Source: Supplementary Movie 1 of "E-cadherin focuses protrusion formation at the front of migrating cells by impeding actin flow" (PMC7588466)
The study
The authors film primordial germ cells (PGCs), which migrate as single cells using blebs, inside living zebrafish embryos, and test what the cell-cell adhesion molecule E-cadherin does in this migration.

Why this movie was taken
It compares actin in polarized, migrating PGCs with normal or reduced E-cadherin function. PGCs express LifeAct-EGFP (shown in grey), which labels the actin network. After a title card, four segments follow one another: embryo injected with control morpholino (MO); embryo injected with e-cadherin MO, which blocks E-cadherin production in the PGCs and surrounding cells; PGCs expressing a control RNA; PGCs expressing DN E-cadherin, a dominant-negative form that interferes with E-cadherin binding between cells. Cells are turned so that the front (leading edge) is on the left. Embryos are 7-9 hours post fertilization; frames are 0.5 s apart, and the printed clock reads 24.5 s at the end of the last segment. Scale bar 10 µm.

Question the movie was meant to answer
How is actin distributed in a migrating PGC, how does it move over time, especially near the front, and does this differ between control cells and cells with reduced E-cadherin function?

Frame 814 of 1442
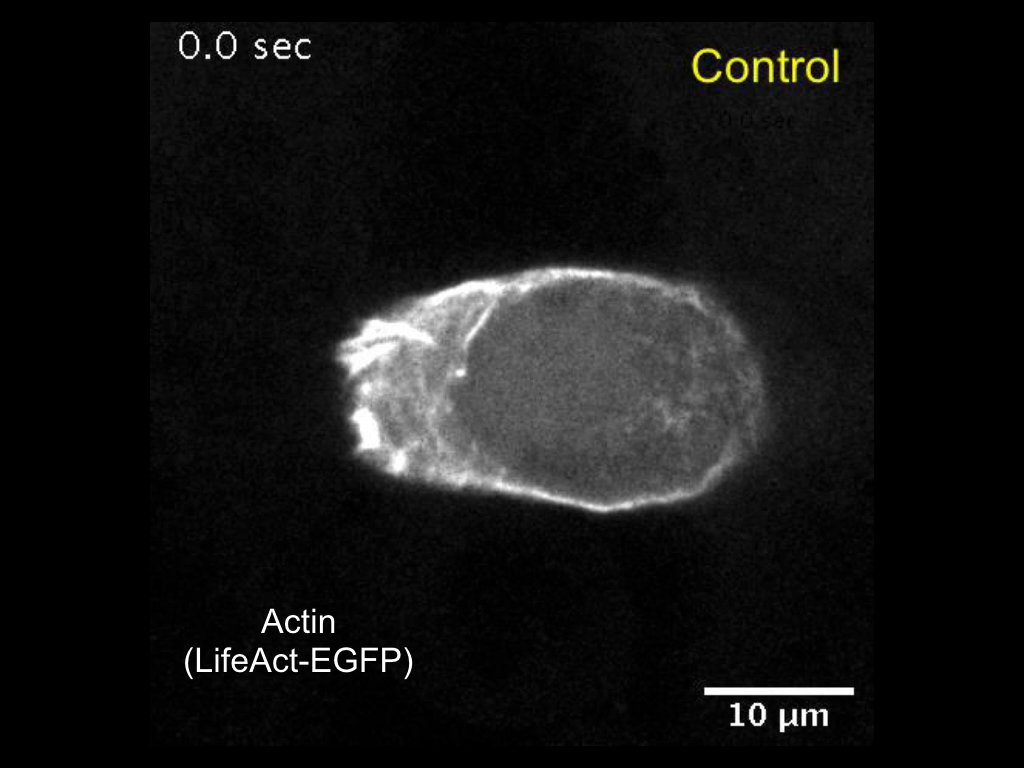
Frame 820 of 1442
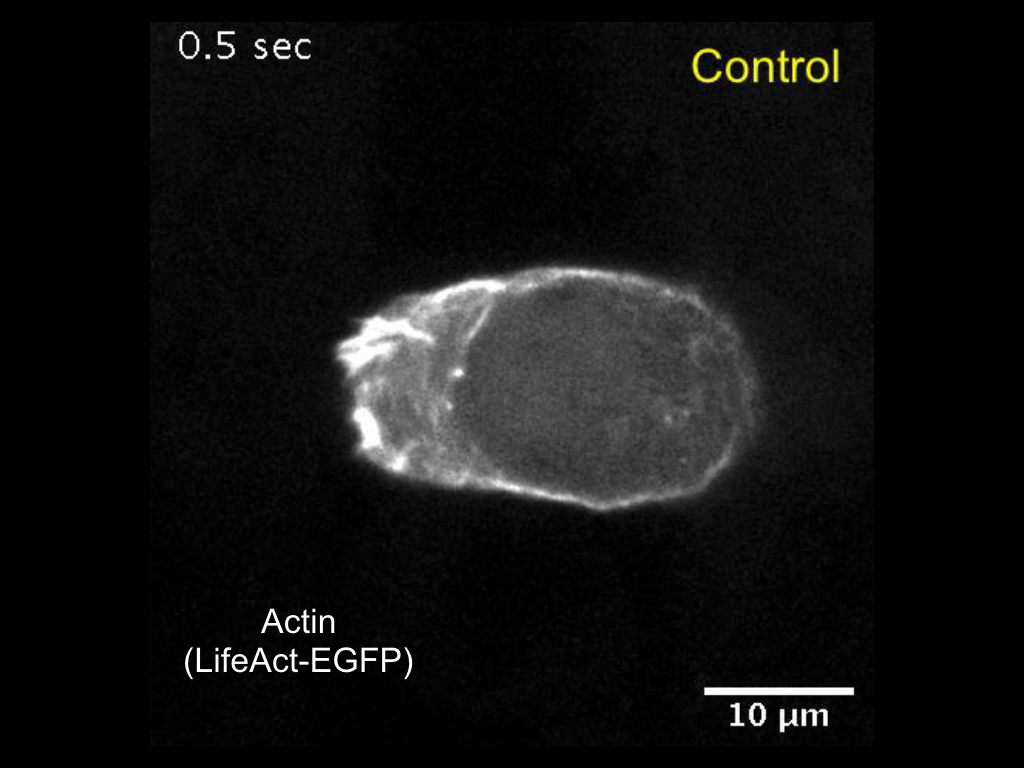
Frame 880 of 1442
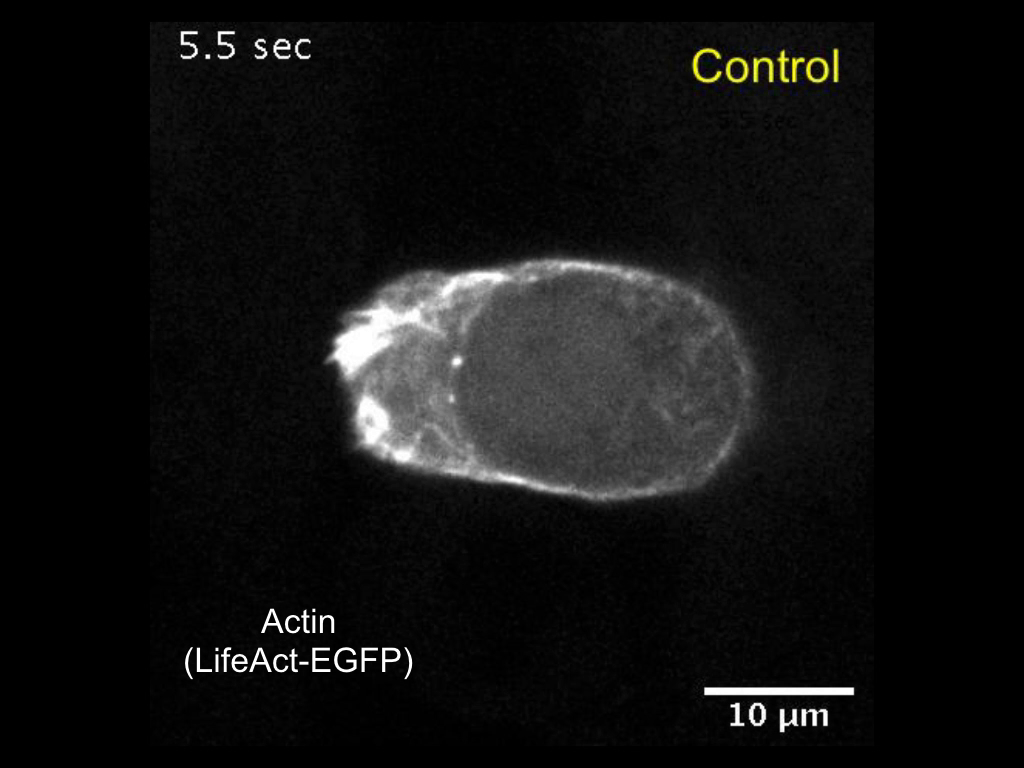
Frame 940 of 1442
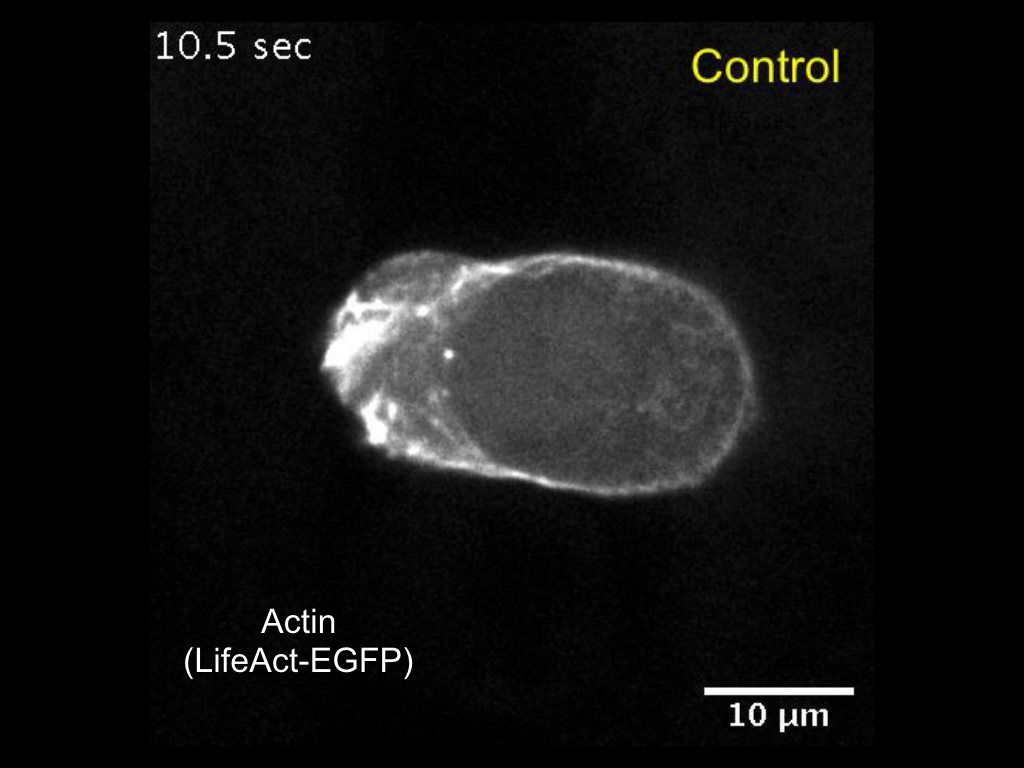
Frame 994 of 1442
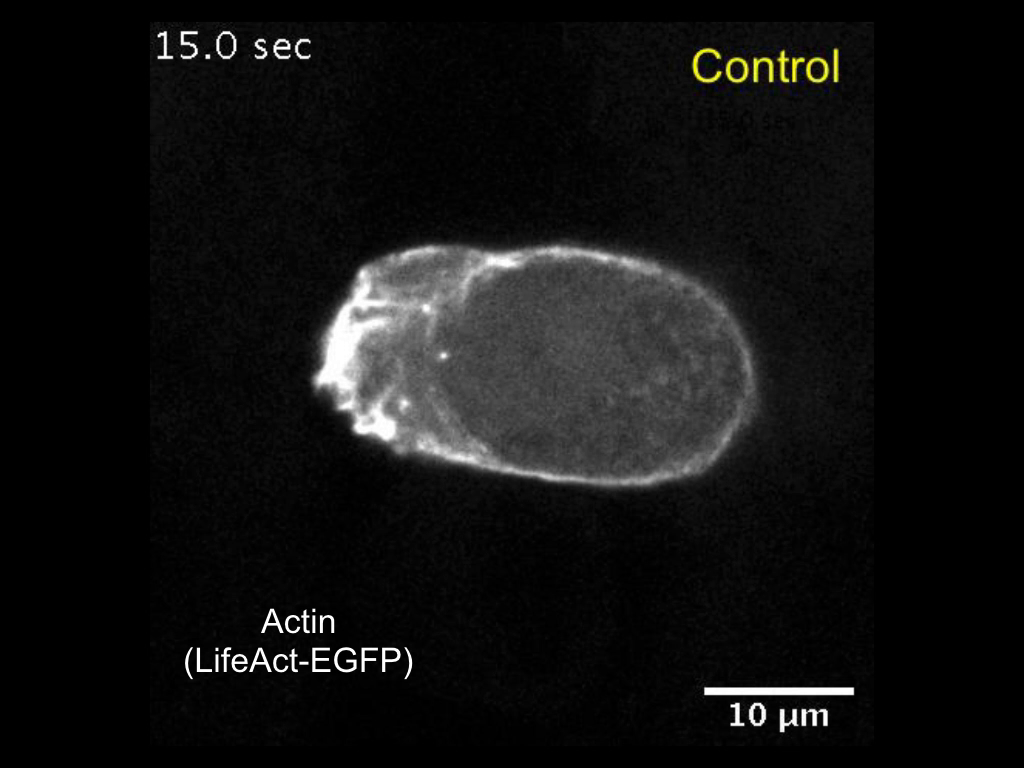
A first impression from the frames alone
Dense front patches in several germ cells open into actin rings or loops about 1 µm across. The clearest case is the control-RNA cell, where a solid patch becomes a ring with a dark core and then breaks up. Similar rings, loops or holes appear in the other cells, so this is probably not peculiar to one condition. The notes treat them as loss of core filaments. Actin around membrane invaginations or folds is an alternative: earlier work on zebrafish germ cells describes surface invaginations that supply membrane to blebs. Macropinocytic cups or contact-site rings are also possible. If they are folds, the rings would mark membrane stores being opened or taken up near the front.

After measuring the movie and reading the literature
Actin ring forms as flowing patch separates
In one of four filmed fish germ cells a bright actin patch at the front clearly bends into a small ring for a few seconds; the patch is seen moving inward while actin brightens again at the edge, and whether the ring holds a membrane pocket could not be tested in that cell.

Germ cells in the zebrafish embryo keep dense actin at their front and continually pull it backwards. The reader saw dense patches opening into rings in several cells and wondered whether they are membrane folds.

The test that would decide this, a membrane or fluid marker in the same cell, cannot be run: this movie has actin alone, in one plane, with the patches clipped to white.

A clear patch-to-ring sequence occurs in one of four cells, the control-RNA cell. A bright bar bends into a C, closes into a ring about 5.5 s into the segment and breaks on its inner side by about 10 s. The core is about 0.5 µm wide and up to about 65 grey levels deep. The patch does not hollow out: the gap starts on the side facing the cell edge. In a kymograph through it the first band moves inward at about 11.6 µm/min, or 8.7 relative to the edge, and a second band appears at the edge at 6 s. That is what is seen. That the second band is newly assembled actin, and that flow causes the gap, is inference. The speed lies within the wide spread the authors plot for control cells, so their own retrograde flow is the simplest account.

Elsewhere the picture is weaker. A bar becomes a loop in the depleted cell; the control-MO cell shows small holes; the DN ring appears only at the end and cannot be followed. An automatic count gives 5, 12, 10 and 3 lasting holes in the four segments; of the 26 whose positions were printed, 25 lie in the front third. A coarse actin mesh would give these, but I judged that by eye.

Movie 6 has actin and membrane in three other cells. Only 12 of 930 hole detections, from 506 linked tracks, carried clearly raised membrane. The same test registers the brightest membrane spots in 91-99% of frames, but thin folds could escape it. Some measurements lean the other way: one hole had membrane signal in several frames, and after allowing for channel coupling hole cores lie slightly above expectation in two of three cells (+2.7, +4.6). So there is no general enrichment, not proof of no membrane.

Front membrane invaginations are known to appear with the actin brushes (review). During the ring's life the nearby edge retreated; the upper side bulged at the same time, but the whole cell was shifting. No link to bleb growth is shown.

The paper measures the flow; I found no mention of rings, but several figures were not opened. What is left as new is one ring-shaped moment in a known flow.

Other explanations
1. Membrane pit or fold lined by actin: about 10%. For: invaginations occur at the PGC front and appear as actin brushes form (review PMC8260996); a C open to the edge is the shape of a pit; one Movie 6 hole (f356-386) intermittently has raised membrane, core up to 131 vs 81-85 in the cell body. Against: in 3 Movie 6 cells only 12 of 930 hole detections (5/265, 2/268, 5/397; repeated frames of 506 linked tracks, so not independent) exceed +15 grey levels of membrane over the same-depth reference; bright puncta do so in 91-99% of frames. Limits: the puncta were chosen as the brightest, so thin folds may be missed; after allowing for channel coupling the hole cores are +2.7, -0.1 and +4.6, slightly above expectation in two cells. These are different cells from the ring.
2. Core filaments lost from a solid patch: about 8%. Against: gap opens at the outward side and the inner wall is displaced. Saturation leaves room.
3. Macropinocytic cup, podosome-like or contact ring: about 5%. Not testable; core never near outside intensity, but blur weakens that.
4. Motion in depth of a curved sheet or bundle: about 12%. Not testable in one plane.

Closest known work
Nearest opened: PMC7588466 (source). Same cells; reports retrograde flow of actin-rich front structures. What is left as new: one patch that takes a ring shape for a few seconds while flowing.
PMC8260996 (opened, passages): review; actin brushes, retrograde flow, front membrane invaginations that appear with brushes. No actin rings in the passages.
PMC13213987 (opened, passages): membrane invaginations at the bleb base beside residual actin cortex; no patch-to-ring change in the passages.
PMC10110502 (opened, passages): actin-rich protrusions in PGCs; no rings in the passages.
PMC5939956 (Goudarzi 2017; not in the open collection): invaginations supplying bleb membrane, known here only through citing papers.
PMC9678364 (abstract opening only): simulated actin rings; different system.

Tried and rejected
First hole detector gave no output; rewritten. The membrane-filled core of one Movie 6 hole did not generalise over three cells. The raw membrane deficit (-8.7, -11.8, -10.5) was not taken as absence of membrane: open actin minima show a similar deficit (-6.6, -6.5, -7.0), and in those minima 1.6, 6.5 and 7.5% exceed +15. Link to bleb growth: the edge at ring height retreated 347 to 356 px (0.5-10.5 s), then advanced with the whole front; the upper side bulged during the ring's life while the cell also shifted upward. One event cannot settle timing.

